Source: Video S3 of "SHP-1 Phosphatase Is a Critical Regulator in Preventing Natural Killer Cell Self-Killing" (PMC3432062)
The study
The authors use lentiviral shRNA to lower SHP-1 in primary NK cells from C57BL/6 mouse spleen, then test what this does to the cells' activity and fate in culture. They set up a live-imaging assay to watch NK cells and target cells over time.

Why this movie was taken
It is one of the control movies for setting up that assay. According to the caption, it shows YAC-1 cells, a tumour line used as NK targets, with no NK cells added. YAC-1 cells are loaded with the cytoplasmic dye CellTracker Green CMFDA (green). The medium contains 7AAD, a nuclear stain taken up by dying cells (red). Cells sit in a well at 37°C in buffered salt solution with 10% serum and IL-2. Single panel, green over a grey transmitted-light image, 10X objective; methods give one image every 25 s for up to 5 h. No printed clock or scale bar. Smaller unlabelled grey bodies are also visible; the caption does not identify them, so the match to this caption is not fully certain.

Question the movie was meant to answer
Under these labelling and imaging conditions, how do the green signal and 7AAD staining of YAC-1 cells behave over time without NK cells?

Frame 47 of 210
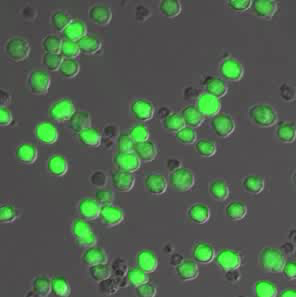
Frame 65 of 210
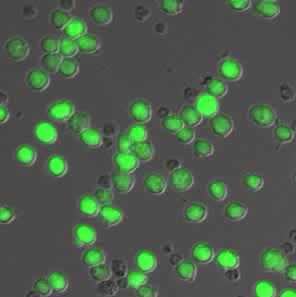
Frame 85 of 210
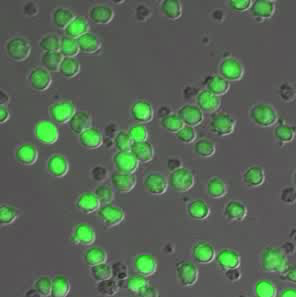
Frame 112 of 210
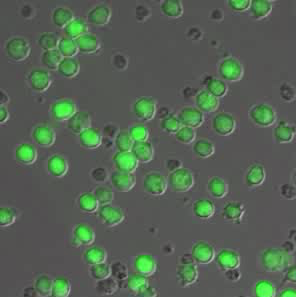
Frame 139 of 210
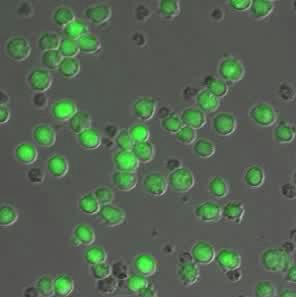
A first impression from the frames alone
A large dye-filled lobe inflates before dye loss, taking cytoplasm from the body. Frames: the round cell gains a corner at 90, has a bright lobe on a neck at 96, and by 102 the body is smaller while the lobe stays bright. By 108 the lobe is a haze and by 112 the body has dimmed but is round again with a rim. Inference: a local cortical failure lets pressure drive cytoplasm into one giant bleb, whose thin membrane then leaks, and the body survives as a sealed remnant. This shows a sequence (bulge, transfer, leak, re-rounding) that may lie hidden behind the single-frame drops in other cells.

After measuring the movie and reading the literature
Tumour cell balloons, then leaks its dye
With no killer cells added, one brightly dyed mouse tumour cell swells, pushes out a single large balloon, narrows as the balloon fills, and then both lose dye, leaving a round dimmer body; eight other cells that lost dye showed no balloon, so this is one example and not the general route.

What cannot be settled comes first. Whether the cell survived or resealed, and what drove the bulge, cannot be tested here. The nearest available test, 7AAD in the paper's own figure, leans weakly against a sealed body.

What is seen is one event in one cell. A very bright YAC-1 cell swells by about a tenth in radius; at frame 90 a corner appears on its wall and grows into a round, dye-filled lobe by frame 96. It is an outgrowth, not a visitor. As the lobe widens from 12 to 16 pixels the body narrows from 21.5 to 17.5 pixels, measured across the lobe axis. From frame 103 the lobe loses its outline; lobe and body fade, and the body levels off and stays round. The image is saturated, so the volumes are rough. They do not balance: the body appears to lose more than the lobe gains, and summed green rises meanwhile.

The best reading is a giant bleb that fails. Swelling, bleb, rupture is the known order in oncosis (PMC3513597), and necked blebs with local membrane damage are known in toxin-treated cells (PMC3931818). Light damage to heavily dyed cells is a plausible but untested trigger.

Two parts of the first reading do not hold. First, this is not the sequence hidden in other cells: of nine dye-loss events counted after about frame 70, only this one has a lobe. Of the other eight, seven complete most of their loss in one frame step without a bulge or enlargement before it, and one fades over several frames. Second, the 'sealed remnant' is not shown. The movie has no red pixels, but the enlarged 7AAD panel of Fig. S2B has a very faint cell-sized spot at this body and at one other dye-losing cell, and none at the brightest green cell. A fainter trace exists early and other cells have spots too, so this is near noise, but exclusion of 7AAD cannot be claimed.

In Video S1 one NK-contacted cell has lasting lobes and turns 7AAD-positive. One of two other movies opened therefore shows something similar, not the same.

The source paper describes this control as having no loss of green; the movie shows loss in at least nine cells. Dye loss alone is therefore a weak sign of killing in this assay. The lobe itself is a clear single example of a known process.

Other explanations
1) Separate cell or fragment arriving and leaving: rejected (0.03); continuous outgrowth, fades in place. 2) Saturation or halo producing the event: 0.05; it spoils volumes, not the presence of the lobe. 3) Failed division: 0.02; one-sided, no daughter. 4) Body is dying and permeable with retained bound dye: about 0.7 for the end state; concerns the ending, not the lobe. 5) NK attack: no small grey body is seen touching this cell in f84-112; 0.03. 6) Same sequence hidden behind other cells' drops: counted against, 0 of 8. Seven of 8 complete 70-94% (one 98%) of the loss in one frame step with no bulge or enlargement before; the eighth (A) fades over several frames, no lobe. A bulge shorter than one frame interval remains possible.

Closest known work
Nearest opened: PMC3513597 (review): oncosis as swelling, blebs forced out by internal pressure, then bleb rupture. Same order of events; there driven by ATP depletion or oxidative stress. PMC3931818 (opened): HEK 293 cells with streptolysin O have spherical necked blebs in which pores are dealt with while the body's calcium stays low. Same: necked bleb, local membrane failure; differs: toxin, annexin readout, repair demonstrated. PMC3131879 ('Blebbing confers resistance against cell lysis'): tried, not available, title only. PMC3432062 (source, opened): not reported. What is left as new: only the setting, a frame-by-frame example in an untreated, CMFDA-loaded YAC-1 control. Searches 17-19, 24-28, 33, 34 found no same case; they match titles and abstracts only.

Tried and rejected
Separate arriving cell: rejected. 'Hidden in other cells': 0 of 8. My own earlier statement that the body shows no 7AAD: withdrawn after enlarging Fig. S2B. Area split including the neck: replaced by chords and far-edge fits. Whole-movie drop scans were swamped by moving cells and pixel flicker early on, so events before about f70 are not counted. Dye conservation and true volumes: not recoverable from the saturated overlay. Prior swelling is not general: thresholded area before loss was flat or falling in the other 8.

